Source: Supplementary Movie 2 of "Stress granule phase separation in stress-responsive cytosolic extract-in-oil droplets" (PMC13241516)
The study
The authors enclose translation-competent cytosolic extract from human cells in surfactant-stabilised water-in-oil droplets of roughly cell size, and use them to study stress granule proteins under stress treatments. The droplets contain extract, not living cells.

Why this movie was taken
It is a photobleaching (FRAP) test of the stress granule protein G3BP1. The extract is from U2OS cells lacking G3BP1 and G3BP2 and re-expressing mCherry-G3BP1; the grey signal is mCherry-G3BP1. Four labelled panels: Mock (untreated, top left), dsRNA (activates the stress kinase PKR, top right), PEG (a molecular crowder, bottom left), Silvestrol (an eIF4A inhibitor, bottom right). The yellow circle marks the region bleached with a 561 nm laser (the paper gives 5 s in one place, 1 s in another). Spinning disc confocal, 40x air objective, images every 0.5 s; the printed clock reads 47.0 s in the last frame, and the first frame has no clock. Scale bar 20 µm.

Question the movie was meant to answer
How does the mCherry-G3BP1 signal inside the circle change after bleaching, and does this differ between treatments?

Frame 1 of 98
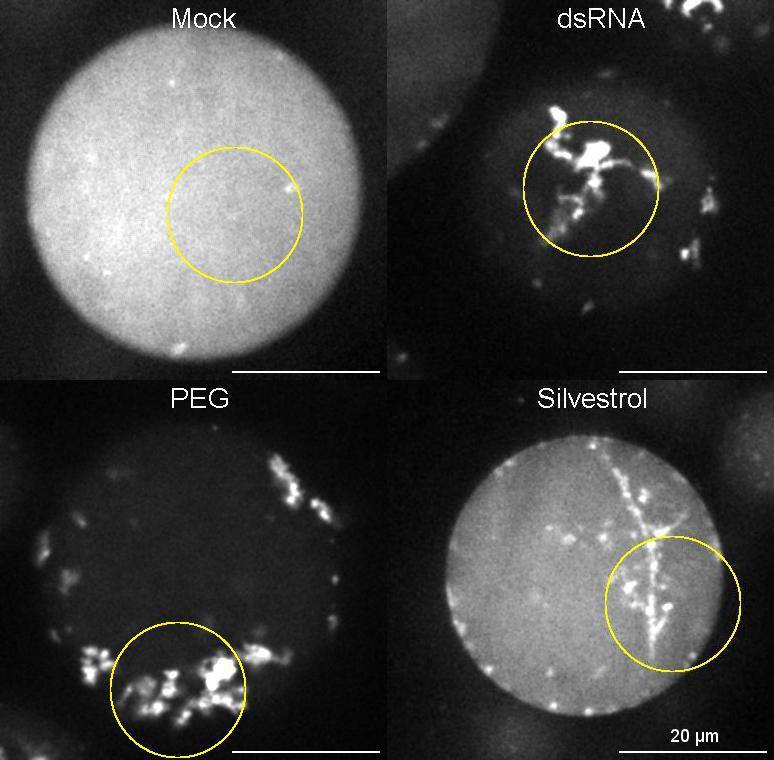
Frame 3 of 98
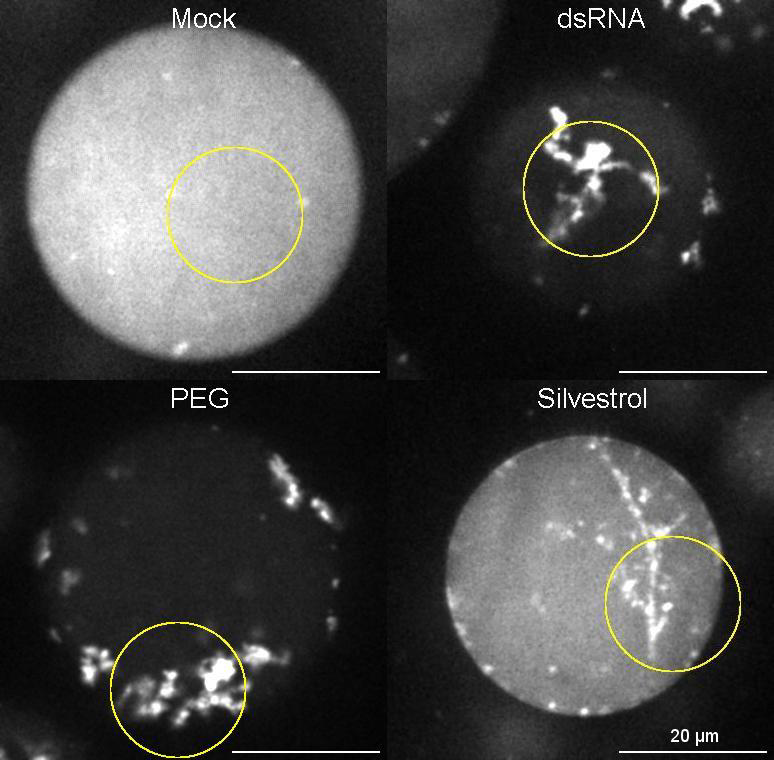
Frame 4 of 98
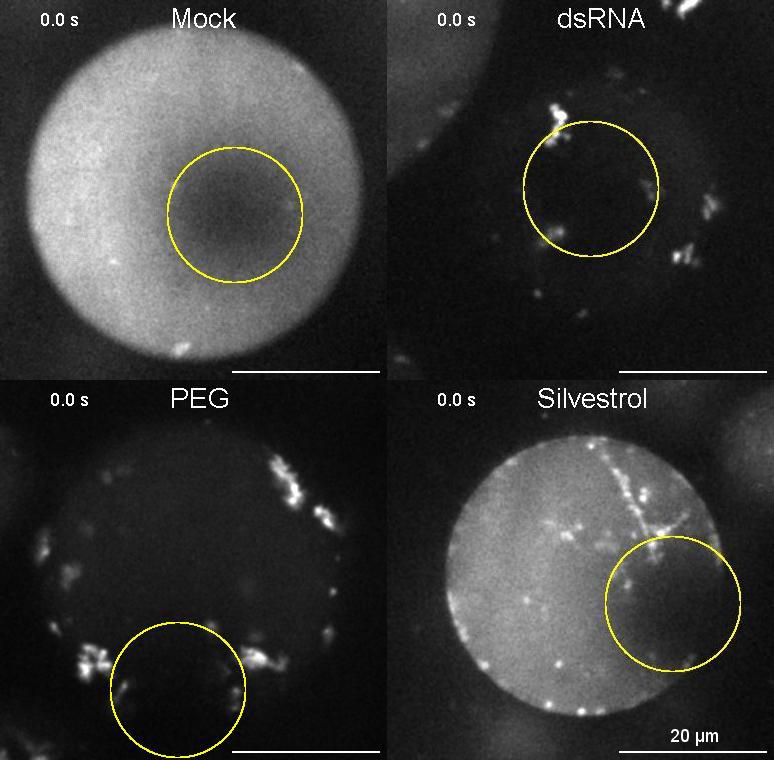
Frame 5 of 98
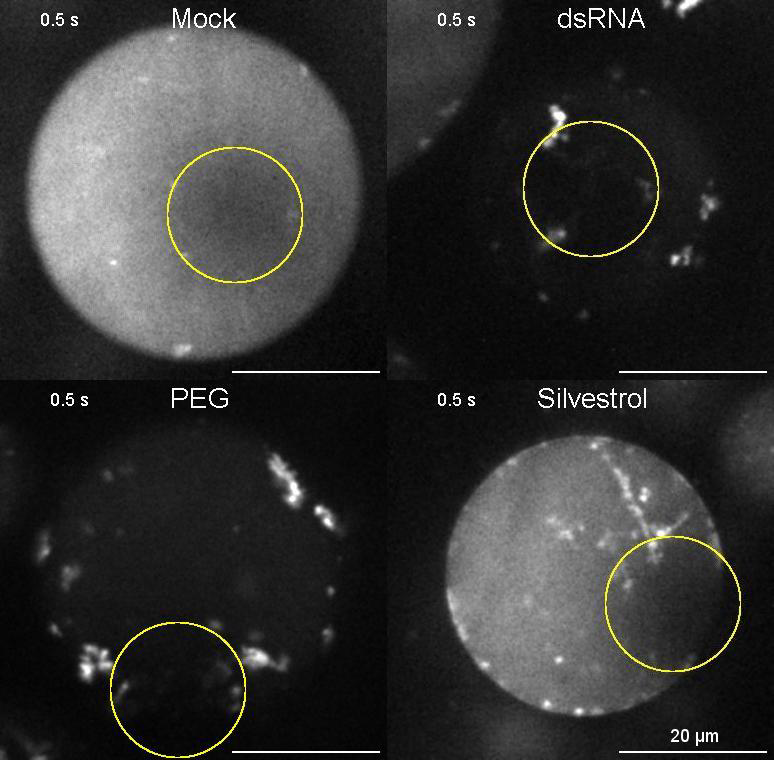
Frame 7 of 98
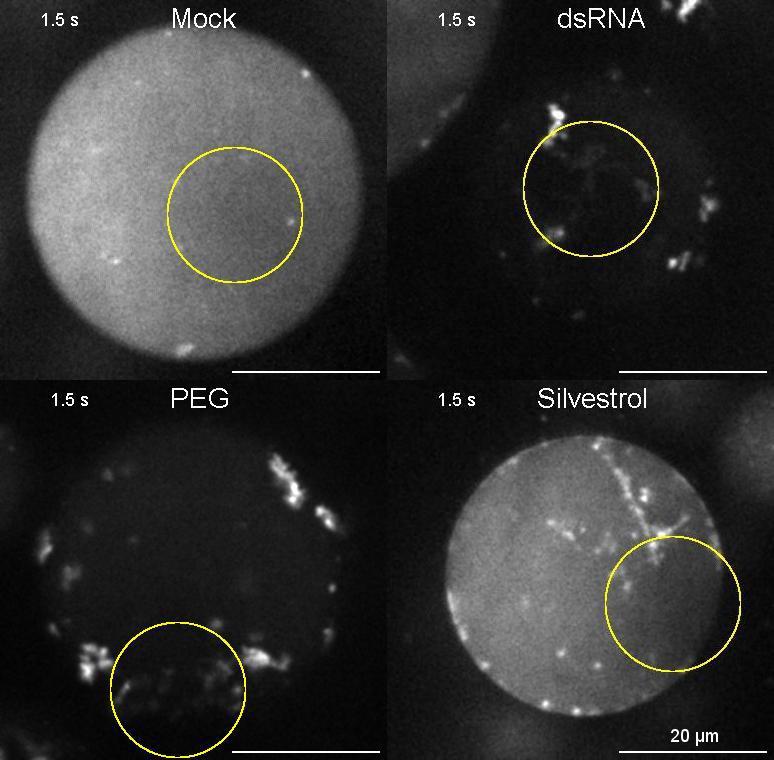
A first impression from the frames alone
Droplets in the same dsRNA field may differ sharply in G3BP1 condensation. Seen: one neighbour keeps a clearly brighter, even, dispersed G3BP1 signal with only tiny edge puncta throughout. The bleached droplet's extract was already dim before bleaching, with G3BP1 in big branched clusters, and another area at the field edge also holds bright clusters. The notes treat dsRNA as one state. Known: dsRNA activates PKR by bringing kinase molecules together, so activation can be switch-like and depends on the dsRNA to PKR ratio. Inference: sealed droplets may respond close to all-or-none, depending on how much dsRNA, PKR or seed material each captured, or on size. Alternatively, the neighbour's clusters lie in another plane. Its brighter dispersed pool argues against that alone, although loading or optical section could differ.

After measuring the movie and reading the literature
Two neighbouring extract droplets differ in G3BP1 clumping
In one focal plane of one film, one extract droplet has gathered its stress granule protein into large clumps while a bigger, partly visible neighbour seems to keep it spread out, but the paper already counts droplets with and without clumps, and the treatment label on this panel is in doubt.

What could not be tested comes first: there is no z-stack, loading marker or kinase readout, and only one pair of droplets. The cause is therefore untested.

What is seen: in the panel labelled dsRNA, the bleached droplet carries branched G3BP1 clusters over 8.9% of its section. The larger neighbour, cut by the frame, shows 0.87%, as faint rim puncta. The neighbour's dispersed signal is steady, 45 at the start and 42 at the end, with a brief 49 as background rose in the bleach frame.

The contrast in dispersed protein is smaller than the film suggests. Before bleaching, at equal distance from the rim, the neighbour is only 1.46 to 1.75 times brighter, and one or two of six sectors of the small droplet match it at the shallower depths. The four- to sixfold gap later follows bleaching, which lowered the small droplet's signal outside the circle from 23 to 11 and then 8. Similar mean section signal (43.4, a lower bound, against 39.5) fits protein moving from pool to clusters in one droplet. But the rims are cut differently, and the neighbour brightens steadily with depth, so optical sectioning remains a serious rival.

The proposed kinase switch is not supported. dsRNA was mixed in before encapsulation, and even the smaller droplet should hold about two million copies, so chance sampling of dsRNA is negligible. Published area distributions look single-peaked. PEG, which needs no kinase, also leaves about 30% of droplets negative at 1% and 37 °C; against this, about 96% respond at 4 °C. Movie 1 shows mild variation, with clusters in 2 of 3 whole in-focus droplets by eye, but similar dispersed levels and no two-state split.

The treatment itself is in doubt. The droplet labelled PEG in this movie matches, by eye at three of three time points, the droplet labelled dsRNA in Fig. 8a. One is mislabelled. If the movie labels are swapped, this field is PEG. I could not tell which.

The paper already plots the general fact. The fraction of dsRNA droplets with condensates ranges from about 14% to 87% between experiments, and the text calls the population heterogeneous. Variation between extract droplets is also known from frog egg extract.

Verdict: one pair that differs in this plane, of a kind the paper already counts. The useful by-product is the label conflict. Next: z-stacks with a loading marker, condensed fraction against diameter, and the authors' confirmation of labels.

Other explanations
1. OPTICAL SECTION (about 30% as main cause): the large droplet's clusters lie out of plane. For: twofold size difference, different rim blur, neighbour signal rising with depth, sector overlap. Against: the neighbour's pool is not depleted, though the margin is only 1.46-1.75x. Test needed: z-stack; cannot be run.
2. CHANCE SAMPLING OF dsRNA OR PKR (under 3%): dsRNA is added before encapsulation; at 250 nM a 31 um droplet holds about 2.3 million copies and a 62 um one about 19 million (copy number computed for dsRNA only, not PKR). Imperfect mixing or rare seeds are untested; rare seeds would favour the larger droplet, opposite to this pair.
3. SWITCH-LIKE PKR (about 5%): published area distributions look single-peaked with a long tail (visual reading of violins). PEG, which needs no PKR, leaves about 30% of U2OS droplets negative at 1% and 37 C; but at 4 C 1% PEG gives about 96% positive, so partial response is not universal and this argument is only moderate.
4. WRONG TREATMENT LABEL (conflict seen; about 50% that this panel is not dsRNA, an even guess): the droplet labelled PEG in Movie 2 is the droplet labelled dsRNA in Fig. 8a, matched by eye at 3 of 3 time points compared (pre, bleach, 30 s). The Fig. 8a PEG droplet is not in Movie 2. Either figure or movie is mislabelled; a simple swap would make this field PEG. Not resolvable from the text or review passages searched.
5. MIXED EMULSION OR UNEQUAL LOADING (about 5%): no loading marker here. Similar mean section signal argues mildly against it.
Rivals can overlap; the label conflict is independent of whether the pair differs.

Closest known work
Nearest: PMC13241516 (source, opened): same droplets; counts positive and negative droplets and per-droplet area. Left over: only a same-field example; no tested bimodality, size dependence or cause.
PMC5922972 (opened, passages): Xenopus egg extract droplets; variation with partition error, larger in smaller droplets. Differs: mitotic oscillation and scarce mRNA.
PMC9388085 (opened, passages): poly(I:C) gives PKR foci in 63-67% of cells, timing variation attributed to release from lipofection reagent. Differs: living cells with variable delivery.
PMC6418704 (abstract only): polymer phase separation starts sooner in larger droplets; opposite in direction to this pair.
Nothing new is claimed beyond the label conflict, which is about presentation and not biology.

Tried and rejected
Error-function fit of both rims was unstable; replaced by edge points and depth-matched profiles. Crude box medians mixed cluster haze with pool. Movie 1 segmentation merged touching droplets and counted rims as hot; used only as a guide. Numerical registration of Fig. 8a to Movie 2 was impossible because figure files are not in the sandbox; the match is by eye. Searches found no report of all-or-none G3BP1 condensation in extract droplets; they match titles and abstracts only. Statement in my first draft that PEG proves partial response unrelated to PKR was softened: at 4 C about 96% respond.

